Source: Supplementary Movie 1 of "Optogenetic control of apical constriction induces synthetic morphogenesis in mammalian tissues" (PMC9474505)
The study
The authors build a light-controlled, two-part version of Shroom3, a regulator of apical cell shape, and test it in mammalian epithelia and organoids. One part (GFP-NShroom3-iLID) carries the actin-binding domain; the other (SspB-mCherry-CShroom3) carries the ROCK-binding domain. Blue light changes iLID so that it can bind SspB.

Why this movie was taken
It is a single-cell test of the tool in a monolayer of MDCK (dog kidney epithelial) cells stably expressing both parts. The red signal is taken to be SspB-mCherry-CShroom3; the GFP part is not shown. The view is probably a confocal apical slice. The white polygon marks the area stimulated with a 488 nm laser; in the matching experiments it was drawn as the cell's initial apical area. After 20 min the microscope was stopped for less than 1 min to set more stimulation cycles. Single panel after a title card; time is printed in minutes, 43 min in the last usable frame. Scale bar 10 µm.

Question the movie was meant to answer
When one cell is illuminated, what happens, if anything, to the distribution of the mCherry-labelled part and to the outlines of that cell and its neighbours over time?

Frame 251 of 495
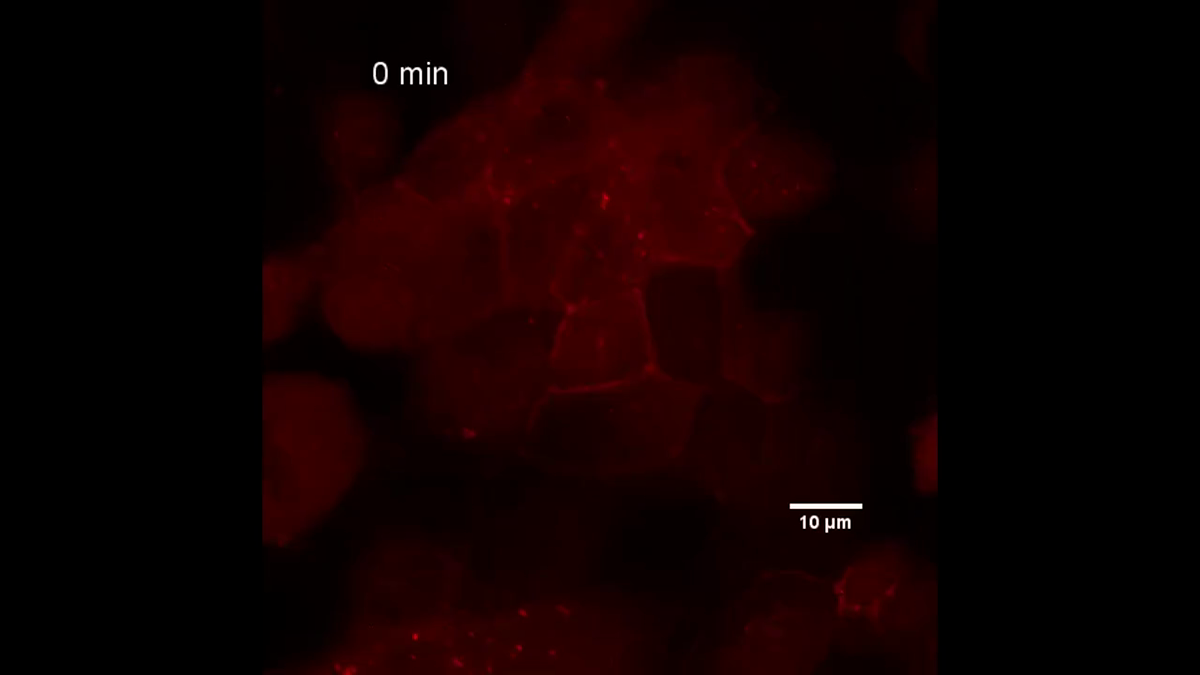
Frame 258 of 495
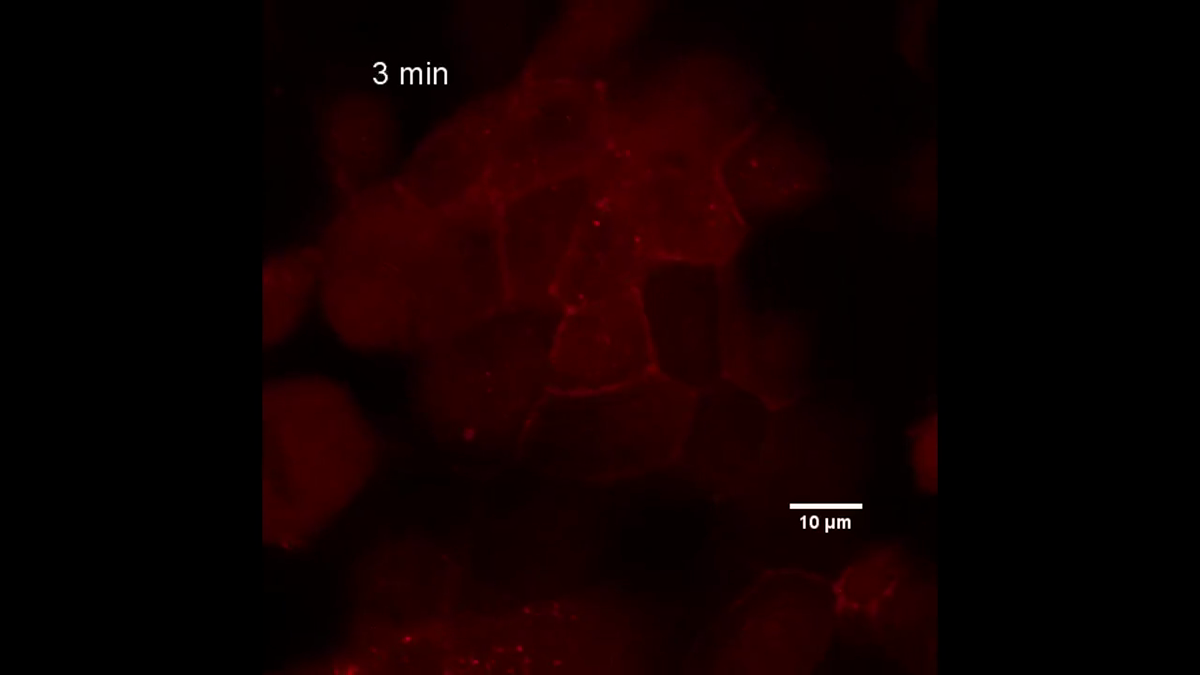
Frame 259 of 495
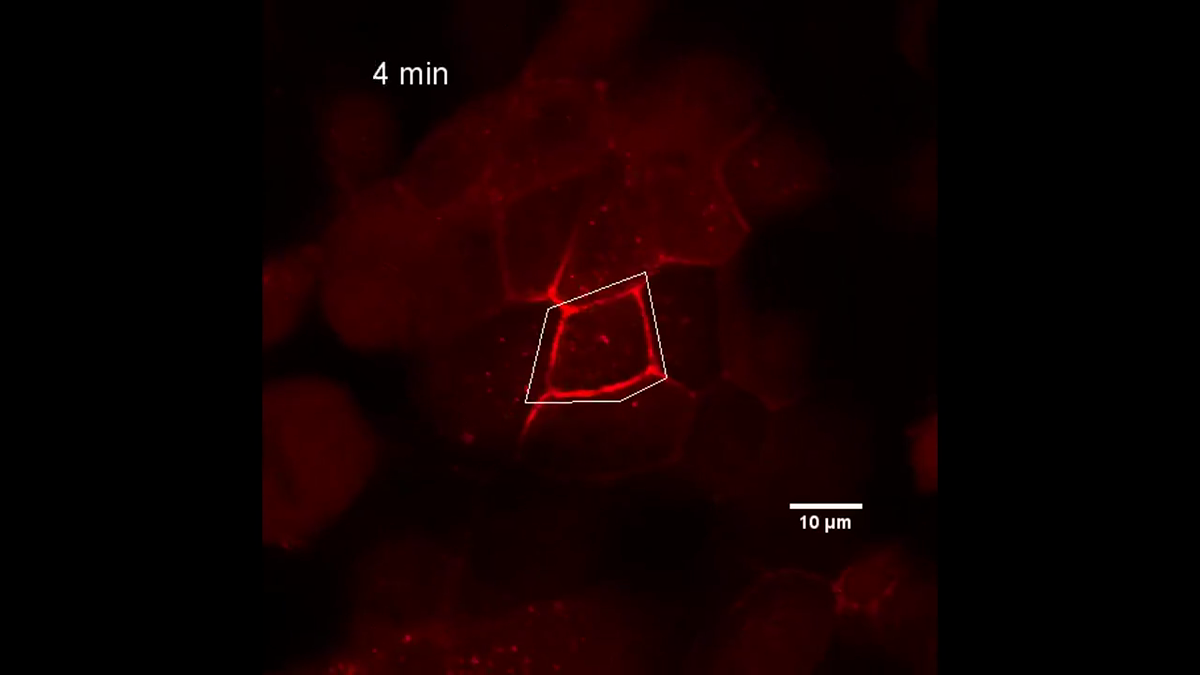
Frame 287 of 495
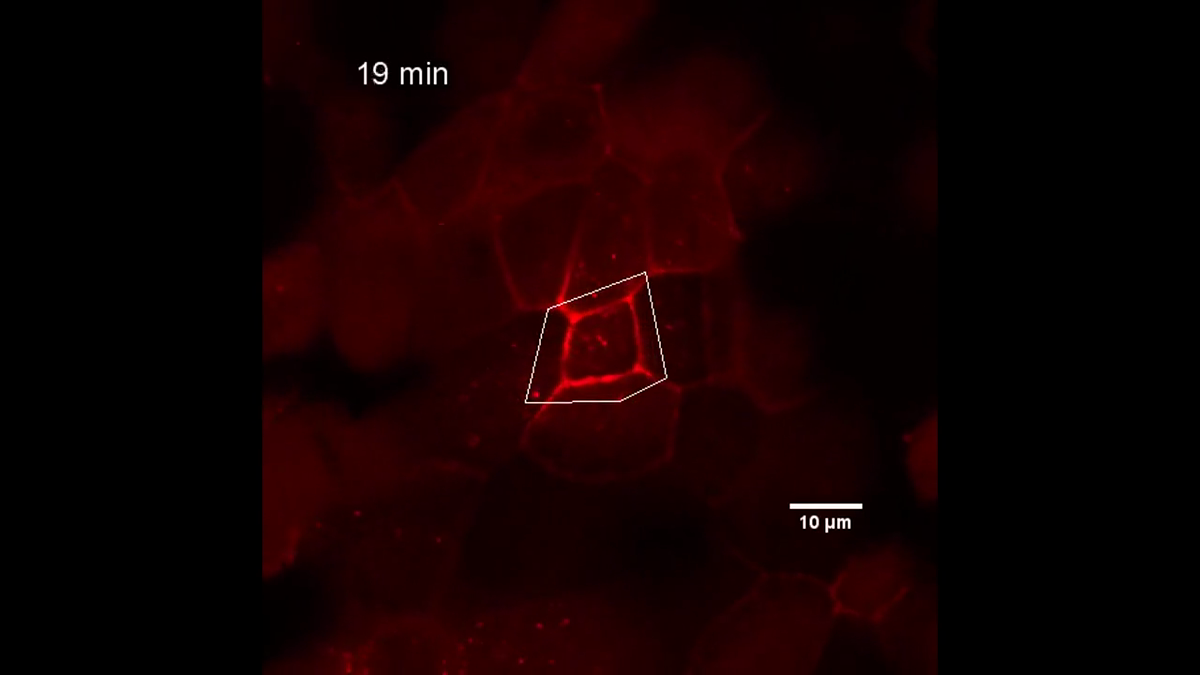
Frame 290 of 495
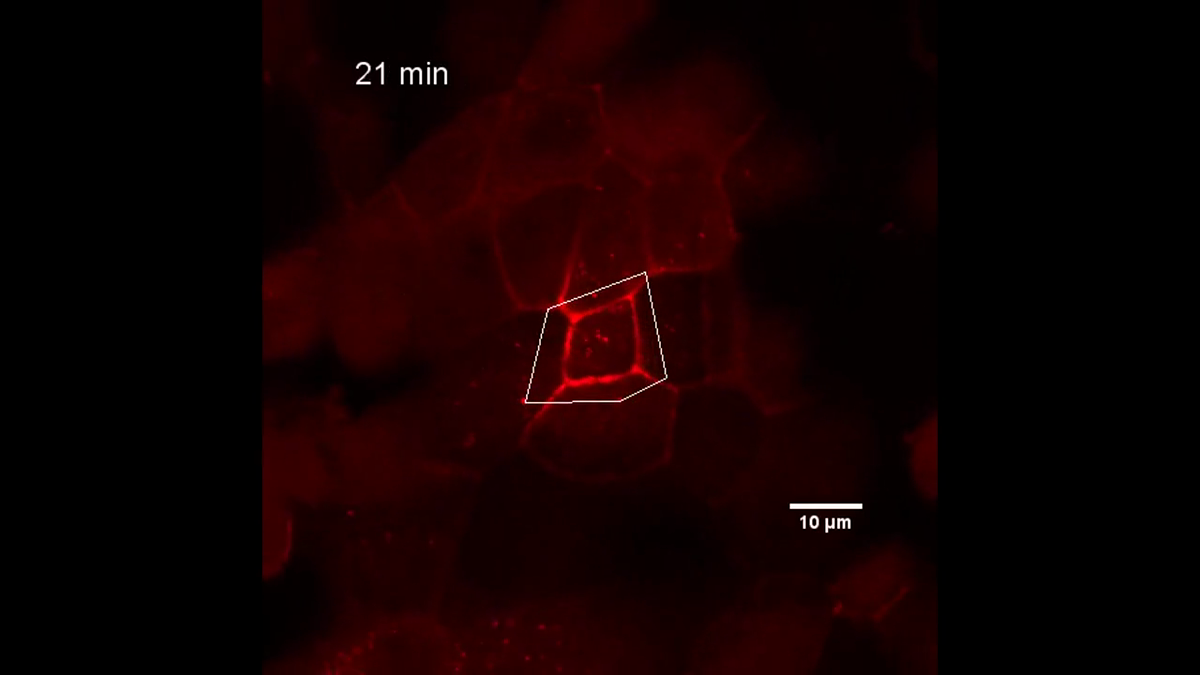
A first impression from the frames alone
The upper neighbour redistributes its own CShroom3 pool along its length, while the illuminated cell shows no matching loss. When light starts, the upper neighbour loses haze at the end away from the light while its near side and the contact leaving the target's upper left corner brighten. At the 20 min pause the far end regains some haze, and it loses it again by 21 min. The fully lit target shows no measurable interior loss. A partly lit cell may act as a sink at one end that drains cytosolic SspB from the other, giving a polarised distribution. In the target, capture on apical actin or supply from below the slice may hide depletion. If the neighbour's near side also becomes contractile, the shared junction is pulled from both sides.

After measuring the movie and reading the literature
Lighting one cell drains its neighbour's loose protein
When one kidney cell was lit, one of the six cells around it clearly gathered the light-sensitive protein at the shared border while the loose protein at its far end dropped by about a fifth, partly came back when the light was briefly stopped, and dropped again when it resumed.

This rests on one target cell in one movie, looped three times. Tests that would settle the cause, such as a z-stack, a membrane marker or a non-expressing neighbour, cannot be run on it.

What is seen is clear in one of six touching neighbours. In the first lit frame the upper neighbour brightens beside the target and its far end falls by about a fifth to a quarter. At the pause roughly half to two thirds returns, and it is lost again at resume: three of three switches. At light-on the fall of 16.9 units compares with -2.3 to +2.8 in distant patches. At the pause and resume the background is noisier. A search of the whole field for the same fall, rise and fall finds this site strongest by far, with two weaker sites, both in touching neighbours. The loss stops at the upper cell's side borders.

It is not general. The upper-left, lower and right neighbours also gain near the target but show no clear far loss, and the upper-right shows neither. The left neighbour fits weakly, and its light-on step is confounded.

The ordinary explanation fits best. Light or activated iLID reaches the near edge, captures diffusing SspB-mCherry-CShroom3 there, and leaves less free elsewhere. Falls in cytosolic signal of 25-37% are a routine iLID readout, and activated iLID is known to extend beyond a lit spot. The source paper proposes light diffusion for effects on nearby cells. This cause is inferred.

Shape change is less likely. The upper cell's side edges move at most 3 pixels at these switches, and later strong constriction of the target brings little further loss. I do not rely on the target's area at the pause, because outline detection changes with border brightness. Tilt in depth and a hidden underlying cell remain possible.

Two parts of the first reading are weakened. Bound protein is uneven in the neighbour, but a lasting gradient of free protein is not shown: beyond about 5 um the lit profile is nearly flat. The unchanged middle of the cell is unexplained. And the target's steady interior (56.5 to 57.3 at light-on) does not show that it escapes depletion, since one slice mixes free and captured protein.

What is left as new is small: one example of near capture with far loss in an untargeted neighbour. It is a caution that light meant for one cell also recruited the tool in its neighbour. Contraction of that neighbour was not measured.

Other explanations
1. Focus or tilt from the target's pull (~10%). Against: at light-on the upper cell's side edges move 3 px (left) and 1 px (right), and over the pause 0 and 1-2 px; after light-on the target lost over a third of its area while far haze fell only 53 to 49. Limits of this test: area is unreliable when borders are dim (it jumps from 7190 to 7930 px2 at light-on), so the pause value (4846 -> 4648) does not prove there was no relaxation; area and haze correlate during slow drift (r 0.82, frames 260-287); one control block (UR) shifts 0.6 px at light-on and 1.65 px in the next step. Height was not measured.

2. The far blob is a separate or underlying cell (~8%). No border is visible at y~220, but there is no membrane marker.

3. Field-wide gain, focus or splice at the pause (~2% as sole cause): distant median change 0.0 at light-on, -0.4 at pause, but -1.4 at resume and +1.0 at 256-258. These muddy the left cell, not the upper one.

4. Compression: not sole cause; three encodings agree. Remainder: unknown.

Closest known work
PMC9474505 (source, opened): same tool, junction capture, reversal, stray light proposed for neighbours; no within-neighbour distribution.

PMC10393062 (opened at passages): nearest for the loss itself. iLID/SspB recruitment is measured as fall in cytosolic intensity (median 36.7% with Lck, mean 25.5% with CaaX) in HeLa. Differs: the stimulated cell is measured.

PMC7735757 (opened at passages): cytosolic prey depletion as readout; states that under prolonged local light activated iLID dimers extend some distance from the lit region. Differs: not epithelial neighbours.

PMC5309899 (opened at passages): optoGEF-RhoA; cells just outside the lit area move inward by transmitted force; no neighbour depletion in the passages read.

Left as new: one example of near capture with far loss inside an untargeted neighbour.

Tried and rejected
Loops as replicates: rejected, same images. Generalising to all neighbours: rejected, clear in 1 of 6. Left neighbour as an independent repeat: weak, since at light-on it mostly cancels a rise one step earlier. Lower neighbour: no loss by ROI, though a small corner spot fits. Movies 9 and 12: not resolved. Target area at the pause as proof against relaxation: withdrawn, outline detection depends on border brightness. Gain-against-loss balance: not used, the shared border holds protein of both cells.

